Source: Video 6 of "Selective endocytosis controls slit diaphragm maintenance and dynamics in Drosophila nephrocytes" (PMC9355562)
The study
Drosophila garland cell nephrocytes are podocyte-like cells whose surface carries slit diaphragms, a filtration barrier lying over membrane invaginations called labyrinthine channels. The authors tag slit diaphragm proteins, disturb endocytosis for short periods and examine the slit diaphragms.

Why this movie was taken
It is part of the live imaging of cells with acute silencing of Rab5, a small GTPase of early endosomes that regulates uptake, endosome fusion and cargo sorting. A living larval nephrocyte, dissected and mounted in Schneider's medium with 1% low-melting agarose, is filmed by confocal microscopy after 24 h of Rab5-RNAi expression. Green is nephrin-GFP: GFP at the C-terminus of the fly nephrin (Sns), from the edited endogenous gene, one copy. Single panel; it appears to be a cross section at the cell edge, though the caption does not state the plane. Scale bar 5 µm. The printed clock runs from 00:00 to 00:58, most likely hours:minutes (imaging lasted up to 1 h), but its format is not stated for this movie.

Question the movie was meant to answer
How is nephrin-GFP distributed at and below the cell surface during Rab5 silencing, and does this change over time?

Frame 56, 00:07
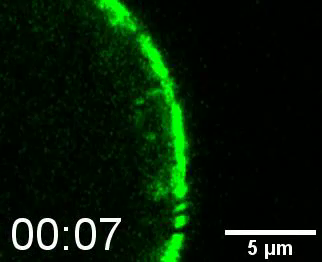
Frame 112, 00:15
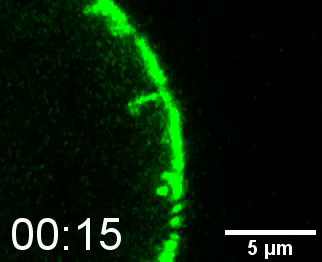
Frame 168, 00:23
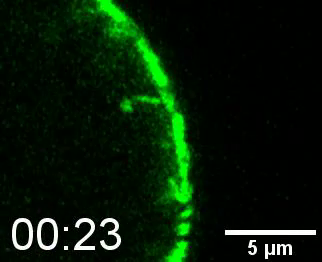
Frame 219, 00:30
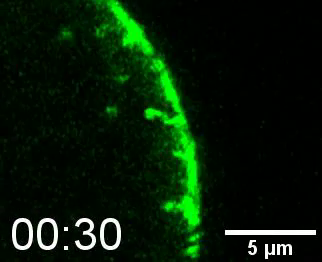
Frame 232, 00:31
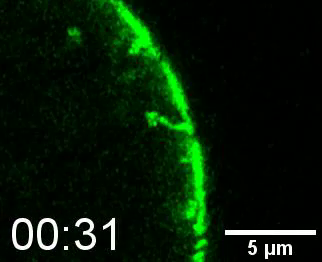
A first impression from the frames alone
A long nephrin process arches, hooks and straightens for about 40 minutes on a fixed root, without net growth. In the frames, one strand keeps returning to the same cortical root. It is hooked at 00:14, arched at 00:21, buckled at 00:30, straight at 00:36 and folded back at 00:38, reaching roughly 2-2.5 µm each time. Nephrocyte labyrinthine channels are usually drawn as static invaginations, so a slack, mobile, nephrin-bearing process is unexpected. My inference is that Rab5 loss leaves an over-long, poorly tethered channel or tubule, driven by cytoplasmic or cytoskeletal forces. The bounded length suggests either a balance of supply and removal or a fixed amount of membrane. The authors may already report nephrin on inward channels; the motion and the bounded length are the less expected parts.

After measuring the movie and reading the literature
Rooted nephrin strand bends below a nephrocyte's surface
In one fly nephrocyte with Rab5 silenced, one thread carrying the filter protein nephrin keeps its attachment at the cell surface while its visible shape bends, hooks and straightens for about 26 minutes, a movement the authors already describe in outline and attribute to moving membrane channels.

What these data cannot test comes first: there is no z-stack, membrane marker, live view of control channels or drug treatment. The result is one strand in one cell, and the only other Rab5-silenced edge view, Video 5, does not repeat it.

Within that limit the strand is real. The movie holds 100 independent images. An attached line of at least 1.5 µm is present in 32 of 32 images between 19.7 and 38.3 minutes, and in 8 of 13 from 12 to 19 minutes. Its base stays beside one nephrin-poor stretch of cortex while cortical landmarks slide together by about 40 pixels; relative to them it shifts by less than 1 µm. It is seen hooked, arched, straight, buckled, tilted the other way, straight again and folded at the tip, over about 40 degrees.

Three parts of the claim shrink. The continuous strand lasts about 26 minutes, or 33 with fragments; at the stated start there is only a stub with puncta. It fades at times. Its length is bounded but not steady: about 2.5 µm, then 2.1, then 1.7, a significant decline (Spearman -0.75). In-plane traces that miss hooks cannot speak for total membrane.

Focus change is the main rival. For true motion: cortex at the root hardly changes between images while the strand region does (0.98 against 0.80), without correlation between them. For focus: the cortex is saturated, autofocus was used, strand brightness steps are weakly shared with another interior zone (rho 0.31, p=0.036, uncorrected), and the strand disappears as cortical gaps fade.

In the control cross section attached objects are about 45 times rarer per length of edge, though 15 of 100 frames score positive and those hits were not inspected. This concerns one cell each, and deep nephrin, not motion: control channels carry no visible nephrin.

The paper already reports dynamic movement of subcortical nephrin, 'likely caused by moving labyrinthine channels', and Figure 4E marks this very strand at 12 and 26 minutes. Channel identity is supported there by dextran colocalisation and electron micrographs. Elongated channels with ectopic slit diaphragms were described earlier in Cubn2 mutants, with internal aggregates on Rab5 silencing.

What remains new is detail: a stable root, reversible in-plane bending and no net growth in one strand. Poor tethering, cytoskeletal drive and limited membrane are untested. Volume imaging with a membrane marker in silenced and control cells would decide.

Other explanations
1. Focus changes across a static curved sheet or tubule (about 0.25 as sole cause; likely contributor). For: single plane and autofocus; strand parts fade and return (images 43, 58, 67); cortical gaps fade around 45 min as the strand goes; brightness steps shared weakly with the upper zone. Against: opposite bends return within minutes while cortex beside the root hardly changes (lag-1 correlation median 0.981 against 0.799 for the strand window; no correlation between the two, Spearman 0.18, p=0.33), and no coupling to cortex or lower zone. Saturated cortex is insensitive to small z shifts, so this is not excluded.
2. A tubular endocytic intermediate that buds vesicles, as the authors' legend suggests (about 0.07 as main identity). For: puncta near the tip and later breakup. Against: puncta may be out-of-plane cuts; no scission was demonstrated.
3. Unrelated structures crossing the plane (about 0.02 for 20-38 min). Against: common base and continuous sequence. Not excluded before 12 or after 39 min.
4. Image noise or video processing (about 0.01). Rigid shift does not account for the change: best-shift correlation median 0.891, 30 of 30 steps below a simulated noise floor of 0.996; but that simulation is crude and probably underestimates noise.
5. Rab5-independent motion of ordinary channels made visible by ectopic nephrin: compatible with the best explanation and fully open, because control channels carry no visible nephrin.

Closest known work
Nearest: PMC9355562 (source; passages and figures opened): same strand, same movie, motion attributed to moving channels. Left as new: root tracking, reversal of bends, length course, in one strand. 
PMC8710305 (opened): Cubn2 mutants have elongated channels with ectopic slit diaphragms, continuous with the outside; Rab5 or Chc silencing gives internal SD aggregates; reducing exocytosis or restoring endocytosis corrects the ingressions. Same over-long-channel idea; the passages read do not report bending. 
PMC10851022 (opened): Rab5 RNAi moves ZO-1 into cytoplasmic aggregates; no live strands in the passages read. 
PMC3753550 (opened): fly embryo tubular membrane invaginations carry Rab5 and elongate on Rabankyrin-5 depletion, budding vacuoles at tips; different cell and cargo. 
PMC8111712 (abstract opening only): clathrin-mediated endocytosis in SD maintenance.

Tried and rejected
A first tracer counted cortex and neighbouring clusters as strand; replaced. A first interior-object detector gave similar densities in control and main movie (21.3 against 23.1 per 100 µm²) because it picked up noise and halo; a depth-matched version gave 0.55 against 13.2. Looped footage: only one duplicate image. Focus jitter tested three ways: neighbouring cortex (no link), lower zone (no link), upper zone (weak link, uncorrected for three comparisons); not excluded. A simulated noise floor was too optimistic to carry weight. Literature searches found no dedicated live study of channel motion, within title and abstract search.

